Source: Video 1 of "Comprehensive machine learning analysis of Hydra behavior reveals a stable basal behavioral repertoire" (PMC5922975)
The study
The authors film freely behaving Hydra, small freshwater cnidarian polyps with a highly deformable body column and tentacles, label the behaviors by hand, and build a computer-vision pipeline that extracts shape and motion features to classify behaviors automatically and look for unannotated ones.

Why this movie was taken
It is one of a set of example clips, each illustrating one of the behavior categories used in the manual annotation. A single Hydra vulgaris polyp (AEP strain) moves freely in a plastic petri dish under a widefield dissecting microscope; no treatment is stated for this clip. There is no fluorescent marker: light comes from the side, so the polyp looks bright on a dark background. Single panel, 300 by 300 pixels. It was recorded at 5 Hz and is described as accelerated 20-fold; the printed clock runs from 0.0 to 39.8 s over the 62 frames of this file, about 0.65 s apart. No scale bar is given.

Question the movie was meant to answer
How do the shape and position of the body column and tentacles behave over the clip, and what kind of behavior is this?

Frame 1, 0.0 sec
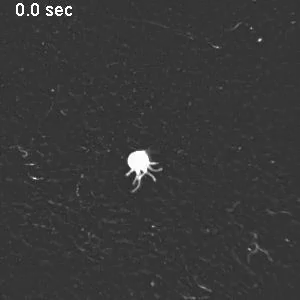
A Hydra polyp is a two-layered epithelial tube around a water-filled gut cavity, with an adhesive foot at one end and a mouth ringed by tentacles at the other. Its muscles are the epithelial cells themselves. From other work, ectodermal cells carry lengthwise myonemes that shorten the column, while endodermal cells carry circular ones that narrow it. Because the enclosed water acts as a hydrostatic skeleton, narrowing the tube can lengthen it. Diffuse nerve nets coordinate the two layers, and distinct neuron groups are linked to contraction bursts and to elongation. The tentacles contract independently and carry the stinging nematocytes used to catch prey.

With no stimulus stated, the clip asks what this nerve and muscle system does spontaneously, read from the posture of column and tentacles.

Here the polyp is strongly shortened: its column is a nearly round ball, without the slender stalk of an extended animal. At least six tentacles fan out from one side, which marks the oral end. They are shorter than fully extended tentacles usually are, but they are not pulled into stubs, and several are curved. The foot is probably opposite or beneath the body, but its attachment cannot be seen. One frame cannot tell whether the polyp is contracting, holding this shape or about to relax.

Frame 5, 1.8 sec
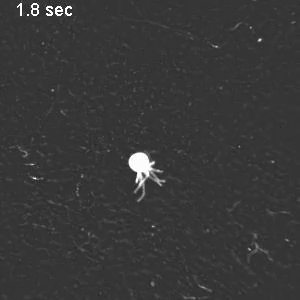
The polyp is starting to move its head out from the contracted ball. The tentacle crown shifts away from the body, and its outer tentacles swing from a wide splay to point more nearly along the oral direction. The crown moves as a unit, so the tissue at its base is probably shifting or tilting, rather than each tentacle bending alone. A short seventh tentacle emerges beside the body, where it had been hidden, which also suggests that the head is turning or coming free.

The rest of the column stays round and is at most slightly smaller. Either the lengthwise ectodermal muscle is relaxing while circular endodermal muscle squeezes gut water toward the head, beginning an elongation, or a compact animal is tilting its head into view. A narrowing column would favour elongation, but none is clear yet. The longest tentacle reaches farther, mainly because its base has moved, though some extension is possible.

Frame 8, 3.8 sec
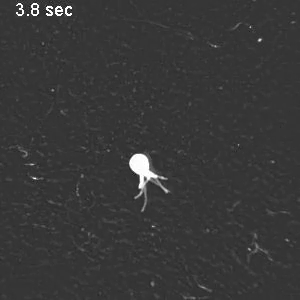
The polyp is now beginning to elongate: the oral part of its column draws out into a taper, turning the ball into a teardrop with the tentacle crown at the narrow end. The crown advances steadily, while the rounded aboral end moves much less and in the same direction. The body also becomes slightly narrower. Lengthening with narrowing favours the elongation reading over a simple tilt of the head, although some tilting may contribute.

Underneath, the lengthwise ectodermal muscle is probably relaxing while circular endodermal muscle squeezes gut water toward the head. The taper suggests that the change is most advanced near the mouth, but the movie cannot separate active squeezing from passive recoil.

The tentacles swing closer to the oral direction, and the short one beside the body is carried forward until it overlaps its neighbour. The longest also straightens, so its farther reach comes from both the advancing base and its own unbending.

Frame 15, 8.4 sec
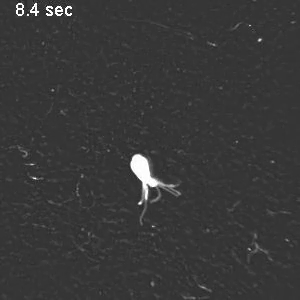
The polyp keeps elongating, and the lengthening now involves most of the column: the teardrop becomes a longer, slightly slimmer club while its aboral end stays almost in place. A fixed rear with an advancing head suggests that the foot is holding, although the attachment itself remains hidden. The column is about a tenth longer by 7.8 s, with modest narrowing. This fits an enclosed water volume being redistributed as lengthwise muscle relaxes and circular muscle probably squeezes.

The column lengthens steadily, but the crown rearranges suddenly between 7.8 and 8.4 s. The short tentacle that had pointed out from the side of the head disappears, a bright rounded knob takes its place, and a thin curled tentacle appears beneath it. The knob is probably that short tentacle seen nearly end-on, perhaps with some of the head turning into view, so it is weak evidence for a bent column. A brief roll or twitch of the crown could move several tentacles at once.

The tentacles on the far side of the head reach outward and look longer and thinner over the interval. The curled one contrasts with their straight posture, which suggests local control as the column lengthens.

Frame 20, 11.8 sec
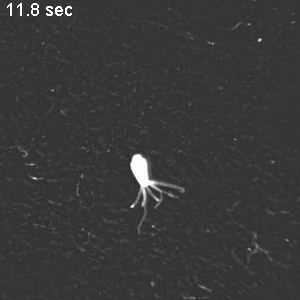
The polyp keeps elongating steadily while its whole column pivots and its tentacles spread into a separated fan. The column axis turns about 12 degrees around the nearly fixed aboral end, away from the side where most tentacles lie, and roughly half of that turn comes with the sudden crown movement just before and after 8.4 s. The pivot fits a held foot, with lengthwise muscle a little tighter on the side it turns toward, although passive swinging could look the same. The column slims as its oral end advances, still consistent with gut water redistributed within the tube.

The knob is gone by 9.2 s. A short, thick tentacle lies in its place, then lengthens or swings into view, as expected for a tentacle turning from end-on to side-on.

The tentacles on that side draw together by about 9.8 s, then part, while one on the opposite side swings outward. The longest reaches farther than its base has advanced, so it is probably extending itself. These separate movements support local control of tentacle muscle, with relaxing lengthwise fibres probably allowing extension and uneven tension bending each tentacle.

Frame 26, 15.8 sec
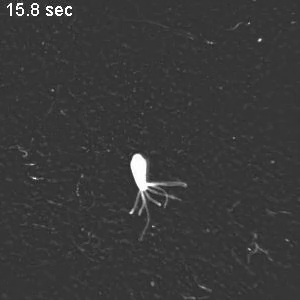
The polyp keeps elongating with no contraction interrupting it: its column lengthens by roughly a tenth and slims slightly, while the rounded aboral end stays put. The outline also becomes smoother and more evenly tapered. This steady, one-way change suits sustained relaxation of the lengthwise muscle, with circular muscle probably holding or adding pressure on the gut water. It could also be partly passive recoil, and the foot's hold is still only inferred. The column turns about 7 degrees farther in the same direction, more slowly toward the end, so the pivot is settling.

The tentacles keep moving separately. The thick strand at the side of the crown has a double outline, so it is probably two tentacles lying together. They uncurl together from a droop to nearly straight, mostly by 13.8 s, and stand almost at right angles to the column. The short one beside the longest tentacle swings clear of it. The longest gains reach mainly early on; afterwards its base advances while its tip hardly moves, so it bows more. It may be slack or dragging in water or on the dish, rather than still extending.

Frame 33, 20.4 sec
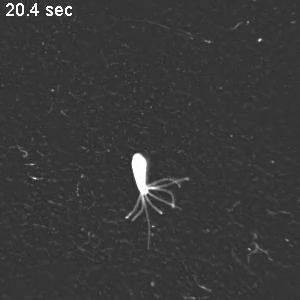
The polyp keeps elongating without interruption. Its column lengthens by about another tenth, at much the same pace as before, and slims slightly while the aboral end stays almost in place, so the extension still fits relaxing lengthwise muscle and a roughly constant gut-water volume. No contraction has broken it so far, which suggests that the contractile nerve circuit is quiet, although nerve activity is not visible here. The pivot has almost stopped.

The two tentacles lying together at the side of the crown now separate. Their tips part by about 17.2 s, they divide along their length, and by 19.8 s one hooks down across the other. This brings the count to about eight.

Several tentacles now reach farther as well as swinging. The two on the opposite side lengthen and turn outward, the second closing on the first. The longest loses most of its bow as its tip moves farther than its base, so it was not firmly stuck and probably extends a little. Local relaxation of tentacle muscle could explain this, with uneven tension producing the remaining hooks and arcs.

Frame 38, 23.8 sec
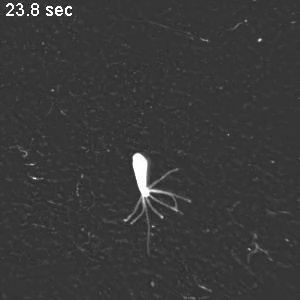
The polyp's tentacles now make the larger movements, but its column keeps lengthening, by about 7% in 3.4 s, and its middle narrows by a similar fraction. The pace is only a little below that of the previous interval. The head advances and the aboral end stays in place, still without a contraction, so relaxing lengthwise muscle around a nearly constant gut-water volume remains the simplest reading.

The two tentacles that crossed at the side of the crown move in opposite directions. The straight one sweeps steadily toward the oral direction with little change in length, overlapping the base of its hooked neighbour. The arched one comes free by 22.4 s, then its drooping tip uncurls until it stands nearly straight, angled back toward the aboral side. Opposite movements of neighbours argue against a shared water current or head rotation, and so strengthen the case for local control. Probably lengthwise fibres shorten on one side of the sweeping tentacle, while tension eases along the inner curve of the uncurling one.

The longest tentacle and the opposite pair move mostly with the advancing head, and the hooked tentacle keeps its bend, so this activity is confined to a few tentacles.

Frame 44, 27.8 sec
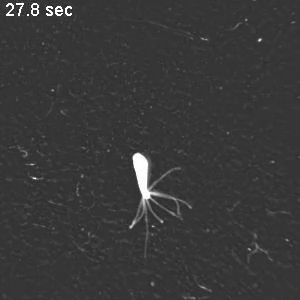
The polyp keeps elongating, but now more slowly: its column gains about 6% in 4.0 s, or 1.5% per second, compared with nearly 2% per second in the previous interval, and no contraction interrupts it. The aboral end stays in place and broad, while any slimming is slight and mainly in the oral half. Lengthwise muscle probably remains relaxed and the column may be approaching its resting length, although this single view cannot show whether its depth or gut-water volume changes.

The tentacles keep adjusting their postures. The opposite pair closes until the tips overlap by about 25.2 s, mainly because the outer one swings inward, and they stay together. Muscle tension on its inner side could cause this; overlap does not prove contact. The sweeping tentacle curves its outer half toward the oral direction, and the one angled back straightens, then bends near its tip by 27.2 s. Such bending confined to outer segments suggests that muscle tension can vary along a single tentacle, not just between tentacles.

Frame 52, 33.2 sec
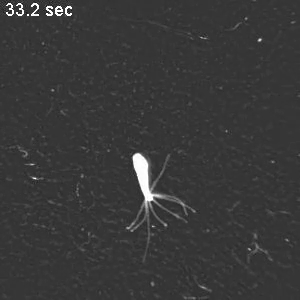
The polyp is still elongating, but more slowly: the column gains about another 5% over a longer interval, its aboral end stays in place and no contraction intervenes. Slimming is clearest near the head, while the aboral part stays broad, so elongation remains uneven along the tube. The head also drifts slightly sideways, so lengthwise muscle may be a little tighter on that side, although pivoting or gentle tilting could look the same.

The tentacles are now the most active part. The one angled back loses its tip bend by about 31 s and sweeps steadily toward the column with little change in length, probably because muscle shortens along its aboral-facing side. The opposite pair parts by 29.2 s as the outer tentacle swings out, then nearly closes again, so the earlier overlap was not lasting attachment. The hooked tentacle partly unbends and reaches farther. This reversible, unsynchronized bending during steady column lengthening suggests that tentacle and column muscles are controlled largely separately.

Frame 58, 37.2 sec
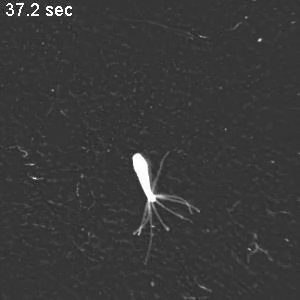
The polyp is still elongating slowly and without a contraction. Its column gains only about 3%, while the broad aboral end stays in place. The head also swings a few degrees sideways, toward the backward-angled tentacle. A steady swing about a fixed rear fits a held foot, with slightly more lengthwise muscle tension on that side, but passive pivoting could look the same.

The opposite pair of tentacles swings toward the oral direction, partly carried by the head. Their tips overlap by 33.8 s, then reappear as a small fork by 35.2 s, with the outer parts now crossing. The shorter tentacle beside the longest loses much of its curve and reaches farther, probably as tension along its inner side eases. The backward-angled tentacle tilts closer to the column at its base while its outer part bends away; its tip moves little, so water drag may add to local muscle bending. The longest mostly travels with the head, so column extension and selective tentacle bending still proceed together.

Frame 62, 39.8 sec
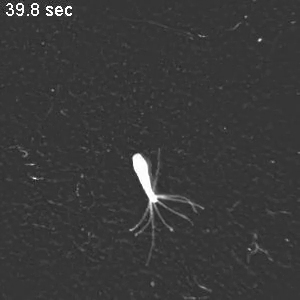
The polyp ends the clip still elongating, but only just: its column gains about 2%, its broad aboral end stays in place, and the head edges farther sideways. With lengthwise muscle probably relaxed, the column may be nearing its resting length, though no plateau is reached.

The tentacles still move separately. The opposite pair slides back over itself, tips merging by 38.4 s, then uncrosses and parts by 39.2 s, again without lasting attachment. The backward-angled tentacle swings steadily closer to the column, and its tip, which had lagged, now follows; this fits muscle acting at its base with water drag delaying the outer part. The crossed tentacles on its side mostly ride with the head.

Overall, the behavior is best read as elongation from a contracted ball to a tapered club, with independent tentacle swaying. No contraction, locomotion or feeding is seen. Foot attachment and the nerve activity behind this remain inferred.

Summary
Hydra is a two-layered muscular tube around gut water. From other work, lengthwise ectodermal fibres shorten it and circular endodermal fibres narrow it, separate nerve circuits are linked to contraction bursts and to elongation, and the two muscle layers can also act together (PMC7452734). Here a polyp starts as a nearly round ball with short tentacles (0.0 s). The head begins to emerge by 1.8 s, and the column is a teardrop by 3.8 s and a club by 8.4 s. It then slims and tapers toward the mouth until 39.8 s, ending roughly 2.3 to 2.5 times its starting length. About half of that gain is made by 15 s. After a quick start the column lengthens at a nearly steady pace until about 24 s, then slows to less than half that pace after 28 s. The aboral end hardly moves, so the foot probably holds. Lengthwise muscle is probably relaxing, while circular squeezing or elastic recoil drives water along the tube. The tentacles, about eight, lengthen, spread and bend in different directions. Notably, one sweeps back beside the column after about 22 s. No contraction interrupts this.

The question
The behavior is elongation, accompanied by tentacle swaying, and the movie answers this clearly at the level of posture. The frames at 0.0, 8.4, 20.4, 27.8 and 39.8 s show the column changing from ball to slim, tapered club while its aboral end stays in place and its head advances. The tentacles change from a short splay to a long, wide fan, with individual crossings and sweeps. A pivot of the column, first one way and then partly back, is secondary. No contraction, somersault or feeding is seen. The study's contraction-burst clip, filmed in what looks like the same dish, shows the reverse: an extended polyp shortens to a similar ball within about 8 s. The ball here therefore probably follows such a burst, although this clip does not show it. The column here ends about a tenth shorter than that polyp began, so it may not be fully extended. One clip cannot show how sharply elongation is separated from swaying, and foot attachment, muscle activity and nerve activity remain inferred.

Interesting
1. The longest tentacle roughly triples its reach as the column lengthens, and several others lengthen too, while their bends remain unsynchronized. A shared relaxation may be overlaid with local bending. Some early gain is unbending, so confidence is moderate. Tracking tentacle arc length, with calcium imaging of neurons and epithelial muscle, would test this.

2. After the head emerges, the column gains about 4% of its starting length per second from 8 to 24 s, then about 2% per second after 28 s. Simple passive recoil should slow continuously from the start, so the steady middle phase hints at sustained muscle drive or gradually released tension, followed by fading drive or a stretch limit. Foreshortening may inflate the early gain. Confidence is high for the late slowing, low for the cause. Imaging endodermal calcium, or blocking muscle activity during re-extension, would separate them.

3. The column axis turns about 19 degrees one way between 7.8 and 15.8 s, partly with a sudden rearrangement of the crown near 8.4 s, holds, then turns back about 10 degrees by 39.8 s, toward the side of the backward-swept tentacle. One-sided muscle tension could link them. The one clearly drifting speck near the polyp keeps the same direction throughout while the column reverses, so a steady current alone does not explain the swing. Confidence is low to moderate. Flow tracers, a side-view camera and repeated clips would test it.

